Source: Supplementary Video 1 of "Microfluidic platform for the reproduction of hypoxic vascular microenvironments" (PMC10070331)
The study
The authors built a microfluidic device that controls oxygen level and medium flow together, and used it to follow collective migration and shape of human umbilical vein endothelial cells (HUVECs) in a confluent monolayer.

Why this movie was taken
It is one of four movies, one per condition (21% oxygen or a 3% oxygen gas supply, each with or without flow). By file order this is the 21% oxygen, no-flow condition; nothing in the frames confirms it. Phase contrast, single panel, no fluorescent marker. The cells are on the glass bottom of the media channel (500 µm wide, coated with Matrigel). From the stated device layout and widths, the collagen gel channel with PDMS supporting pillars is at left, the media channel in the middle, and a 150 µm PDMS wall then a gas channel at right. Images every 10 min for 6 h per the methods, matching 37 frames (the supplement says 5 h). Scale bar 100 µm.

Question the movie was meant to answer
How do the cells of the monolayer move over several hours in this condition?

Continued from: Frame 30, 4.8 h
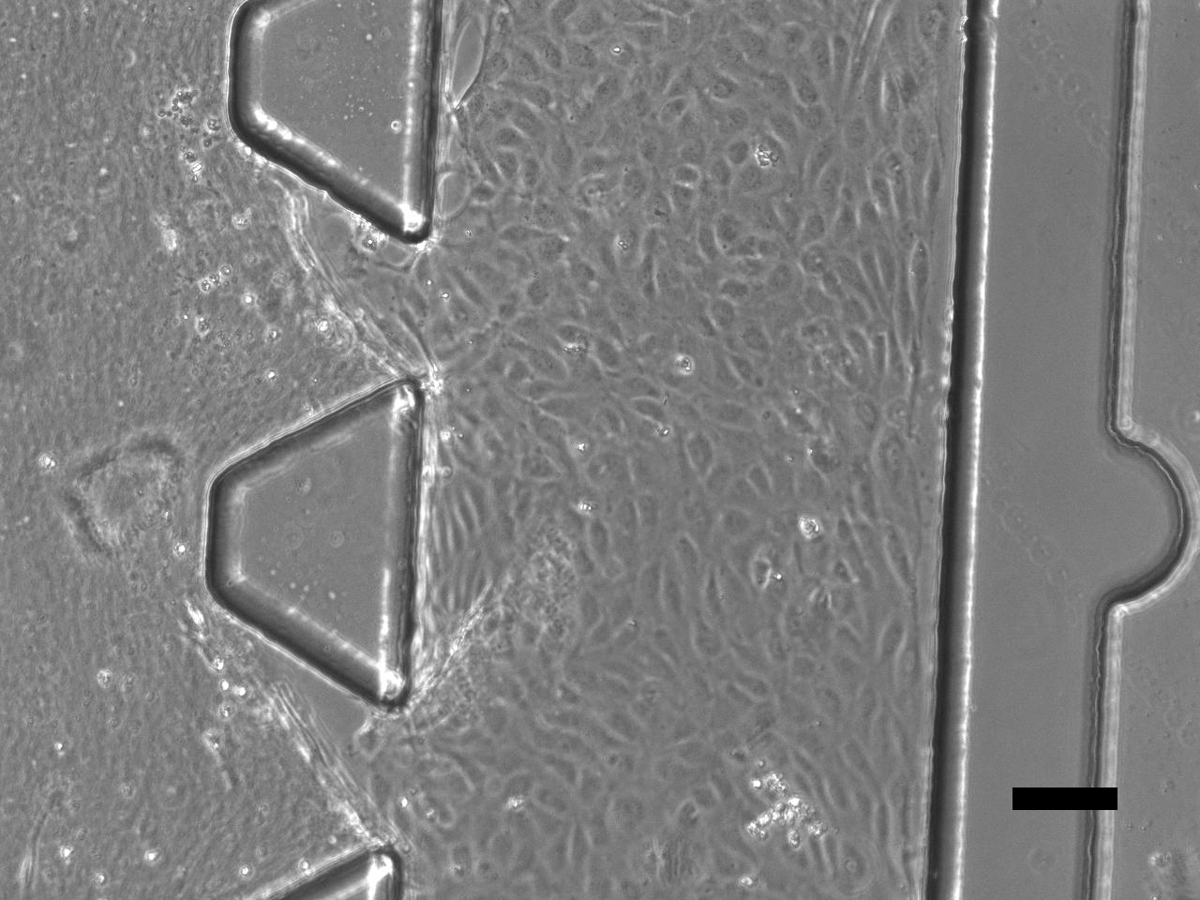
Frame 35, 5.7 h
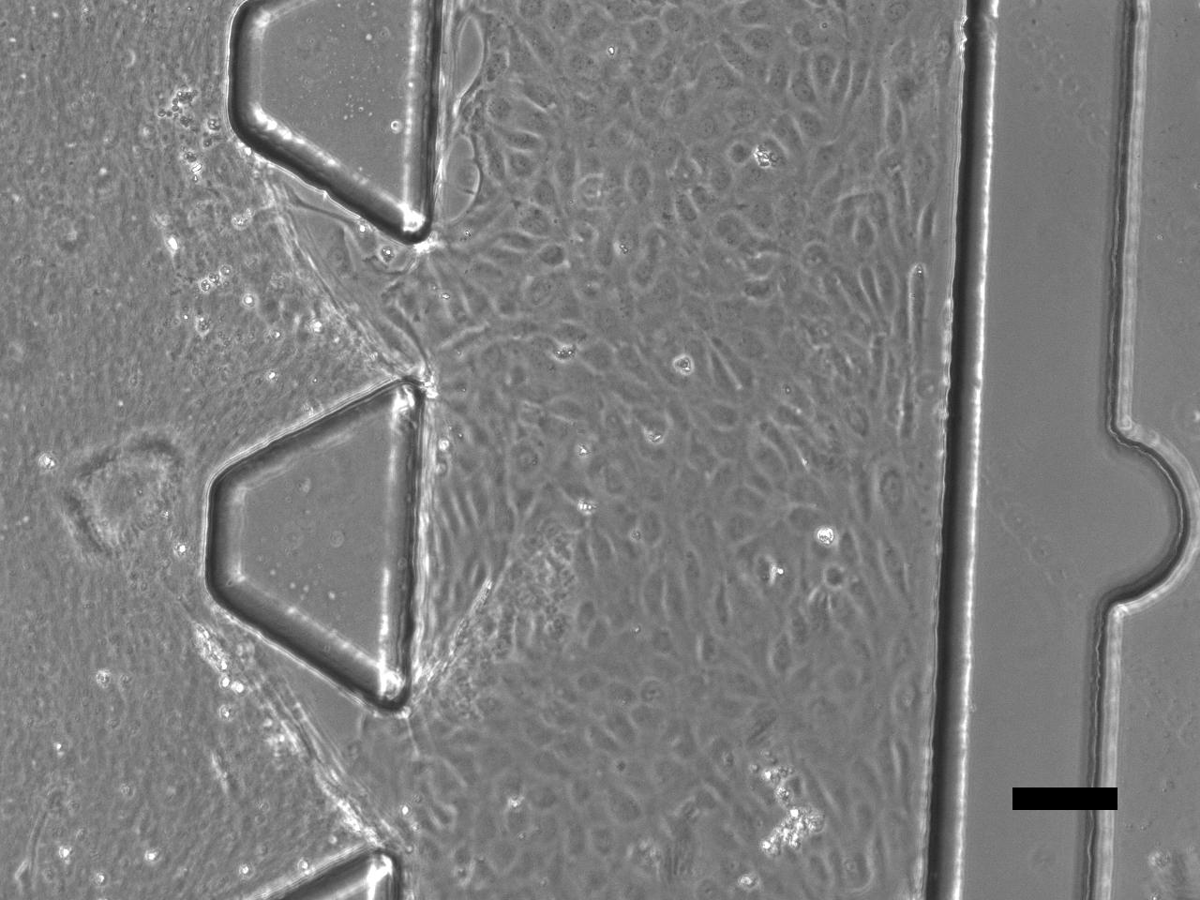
The gel-face cells continue to share tension. The lower band stays continuous and brightens a little, and the irregular gel cell remains as a lumpy, elongated body against its upper end, so it has neither joined the band visibly nor moved deeper. The looped attachment at the middle pillar's tip gives way to a thin strand by 5.2 h, consistent with a cell pulled thin as it holds on. The upper band thins slightly at its upper end, with a broad, thin cell, a probable nucleus showing in it, spread over the smooth area behind.

Beside the upper pillar, the lower pocket lengthens below the persisting upper one, which favours progressive local detachment over repair.

Along the gas-side wall the whole group slides at about 9 µm/h, and two slender cells in line run faster, each near 40 µm/h in the same direction, the strongest sign of guidance by the boundary. Mid-channel net drift stays small.

The bright round cell near the gas side stays round without daughters and shifts about 15 µm, so a dying or loosely attached cell remains likelier than mitosis. A small mid-channel cell compacts to a bright-rimmed ball at 5.0 h, is two-lobed at 5.3 h and then a ring of fragments rather than two spreading daughters: probably apoptosis. The granular clump draws into two pieces, probably carried by moving cells beneath.

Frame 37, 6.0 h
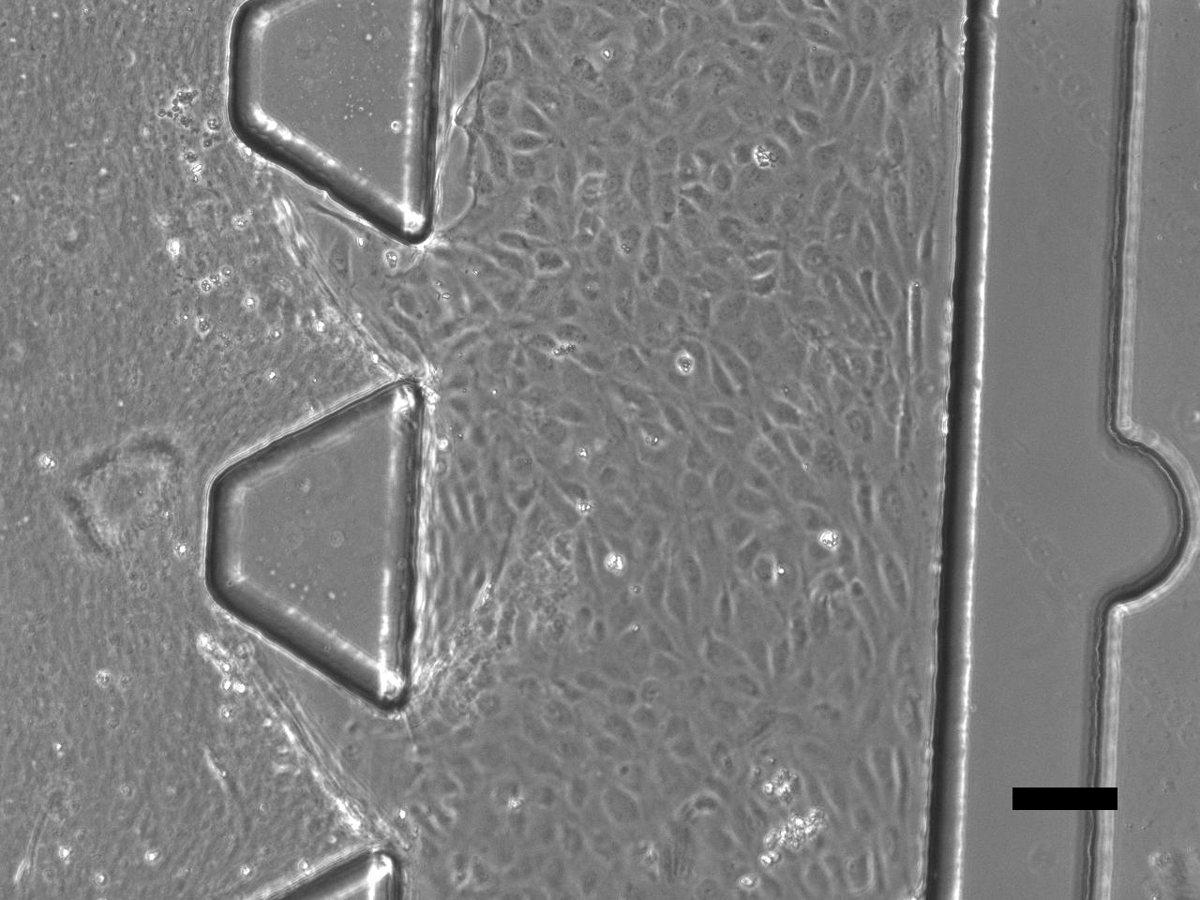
The endothelial cells keep the sheet closed while pulling hardest at its gel-side edge. The upper band regains contrast, most clearly as a thicker, brighter bundle at its upper end, so its earlier thinning was temporary and probably reflects renewed actomyosin contraction. The lower band holds. Both smooth pockets beside the upper pillar persist, the second slightly flatter, with no sign of closure.

Along the gas-side wall, the two slender cells each shift about 15 µm in 20 minutes, parallel to the wall and over both intervals, while the broader group around them moves the same way at about 7 µm/h. The fast pair are probably crawling along the wall, guided by it.

A bright round body appears mid-channel only at 6.0 h. It could be a cell rounding for mitosis or one settling from the medium; the movie ends too soon to tell. The older round cell still shows no daughters.

Sharper focus makes mid-channel cells look crisper, but bodies resting on them hardly move. Over six hours the cells show local shuffling in mid-channel, a persistent one-way slide along the gas-side wall, a few divisions and repeated contraction at the gel-side edge.

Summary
HUVECs form a sheet whose junctions, in other work, link the stress fibres of neighbours (PMC2845098) while integrins grip the matrix. That allows cells to crawl and rearrange without opening the layer. Here the mid-channel sheet stays closed for 6 h: cells lie in small oblique streams around 1.5 h and look plumper and more mixed in orientation by 3.2 h, though changing focus exaggerates this. At least four cells divide within it, two beside the gas-side wall by 1.0 h and two near the upper pillar at 2.3 and 2.5 h. One small cell probably dies by fragmentation near 5.3 h, and a round body near the gas side from 4.2 h may be another.

Cells within about 100 µm of the gas-side wall slide along it together from the start, about 5 µm/h at first and 7–9 µm/h later, roughly 40 µm in all. Two slender ones run at about 40 µm/h in the last hour or more.

The gel-side edge is the most mechanically active. A bridging cell draws back by 2.3 h, a strand spans the upper gap again at 2.5 h and breaks up by 3.2 h. Strands span both gaps from the start; the lower set is a nearly continuous band by 2.3 h, the upper one by 4.8 h. Beside the upper pillar, two smooth pockets merge by 1.8 h, are separated again by 2.3 h and persist to 6.0 h.

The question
The cells move in two ways. Mid-channel cells shuffle locally, changing shape and neighbours, with local speeds of about 6–8 µm/h but net drift of only about 1–2 µm/h. Cells beside the gas-side wall move persistently in one direction along it, while those beside the pillars show almost no net movement. Edge cells mostly pull and release rather than advance into the gel.

Flow is not needed to explain the wall-side slide: wall-side cells also move coherently along the gas-side wall in two of the paper's other movies, without a fixed direction. In other work, HUVECs aligned by grooves form streams about 100–150 µm wide, which need cell–cell contacts (PMC9120158). The wall is probably a comparable guide here, but nothing tests that. One field per condition cannot show an effect of oxygen or flow.

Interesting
Cells at the gel face hold bands between pillars that brighten over hours. They may share actomyosin cables anchored at the pillar corners, although bundled collagen could look similar. I am fairly confident of the bands, less of their cause. Actin and collagen imaging, then laser cutting or blebbistatin, would test this.

Smooth pockets beside the upper pillar merge, split and change size but never vanish. Repeated local detachment could make this boundary leaky, but very thin cells remain possible, and one such cell does spread over the smooth area in the upper gap. My confidence is moderate. A membrane dye with VE-cadherin labelling would separate these, and a fluorescent dextran would test leakage.

A granular strip runs from the middle pillar's lower corner into the sheet, faint at 0.2 h and steadily coarser to 6.0 h. It could be vacuolated, stressed cells, piled-up cells, or Matrigel gathered by traction. I am confident it persists but not what it is. Labelled matrix, a viability dye and confocal sections would distinguish these.

